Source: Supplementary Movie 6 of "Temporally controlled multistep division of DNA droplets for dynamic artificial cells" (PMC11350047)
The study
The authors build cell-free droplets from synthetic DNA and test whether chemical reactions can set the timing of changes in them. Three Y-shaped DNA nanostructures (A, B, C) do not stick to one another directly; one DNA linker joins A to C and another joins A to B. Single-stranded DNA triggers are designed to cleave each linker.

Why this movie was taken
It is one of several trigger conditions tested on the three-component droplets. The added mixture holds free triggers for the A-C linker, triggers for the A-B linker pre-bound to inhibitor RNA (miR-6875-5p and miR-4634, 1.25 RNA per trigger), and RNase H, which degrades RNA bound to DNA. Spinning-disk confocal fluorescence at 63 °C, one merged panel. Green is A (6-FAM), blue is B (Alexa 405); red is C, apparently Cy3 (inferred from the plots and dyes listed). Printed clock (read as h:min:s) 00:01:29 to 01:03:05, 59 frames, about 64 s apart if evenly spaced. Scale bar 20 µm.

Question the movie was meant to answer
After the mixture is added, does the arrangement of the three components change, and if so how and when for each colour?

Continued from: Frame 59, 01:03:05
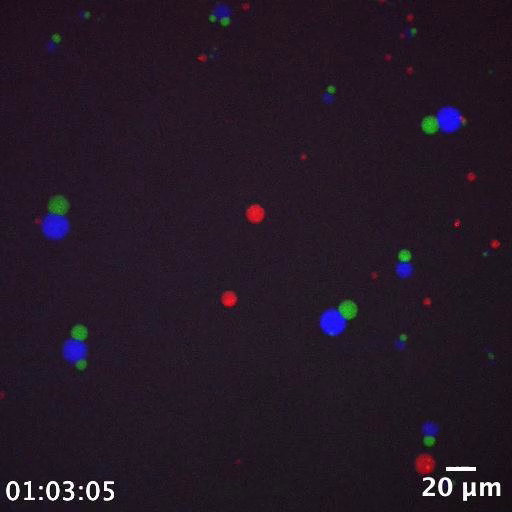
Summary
The system is a cell-free DNA condensate whose Y-shaped components mix only while linkers join A to C and A to B. At 00:01:29 the bodies were already patchy clusters with small C spots. C then demixed, rounded up and was almost fully separate by about 00:09. A and B stayed miscible: their bodies fused, mixed internally and relaxed more slowly than C, as a still-linked phase might, through higher viscosity or lower surface tension. Even mixing lasted to about 00:28. Faint A-B mottling began at about 00:29, was clear by 00:29:57–00:31:48 and coarsened into A domains within a B network by 00:34:23. B then coated A, until small bodies became touching A and B droplets at about 00:43 and large ones followed by 00:53–01:03. Droplets of A, B and C also lost volume, before and after demixing. The order fits the design: free triggers cut A-C first, while RNA delays A-B cutting until RNase H removes it. The movie shows the demixing, not linker cutting or RNA digestion.

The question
Yes, the arrangement changes in two ordered steps. C leaves first, with spots coarsening from 00:01:29 to round free droplets by about 00:09, and stays separate thereafter (00:14:43). A and B still share bodies at 00:25:57, are partly demixed at 00:34:23, and occupy distinct, mostly touching droplets at 01:03:05. The second demixing thus begins about 20 minutes after the first is nearly complete. In the companion movie of the opposite pathway (Movie S7), B separates first and C demixes from A only near 00:30, so the order follows the mixture added rather than being fixed by the components. Timing is answered only partly: there is no pre-trigger frame, jumps of the field with refocusing and channel shifts blur the A-B onset, and stacked droplets blur its end. Assigning the delay to RNase H itself still needs a condition without it.

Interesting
1. A-B demixing appeared in the core and outer parts of bodies within the same one or two frames, not from the surface inward, although a thin B-rich rim was already present. Linker loss may cross a miscibility threshold, as in spinodal decomposition (fairly confident in the pattern, less in the mechanism). Test: fast 3D imaging at several trigger doses, with a labelled linker to report cleavage.

2. B first coated A, then the two became attached droplets that rarely parted, while C often drifted off. In the A-B-only movie (Movie S1) the coat is the other way round, A outside B, yet many pairs also stay attached past 01:30. Which partner coats may therefore depend on composition or conditions, and rising A-B interfacial tension could end the coating (moderately confident); leftover linkers holding the contact are a guess. Test: measure contact angles over time and add excess A-B trigger late.

3. All droplets shrink. An isolated C droplet goes from about 15 to 10 µm between 00:08:48 and 00:23:14, and another from about 17 to 10 µm between 00:31:48 and 01:03:05, without dividing and with little change in brightness. The bottom A-B body, about 30 µm across at 00:34:23, ends as B of about 17 µm plus A of about 12 µm, roughly a quarter of its volume. DNA probably dissolves rather than densifies (fairly confident in the shrinkage, less in the cause). Related Y-motifs condense only near 61–64 °C (PMC10044877), so 63 °C may be close to the dissolving point, or cleavage may weaken the phase. Test: trigger-free droplets held at 63 °C and at a slightly lower temperature, with z-stacks and calibrated intensity in droplets and solution.

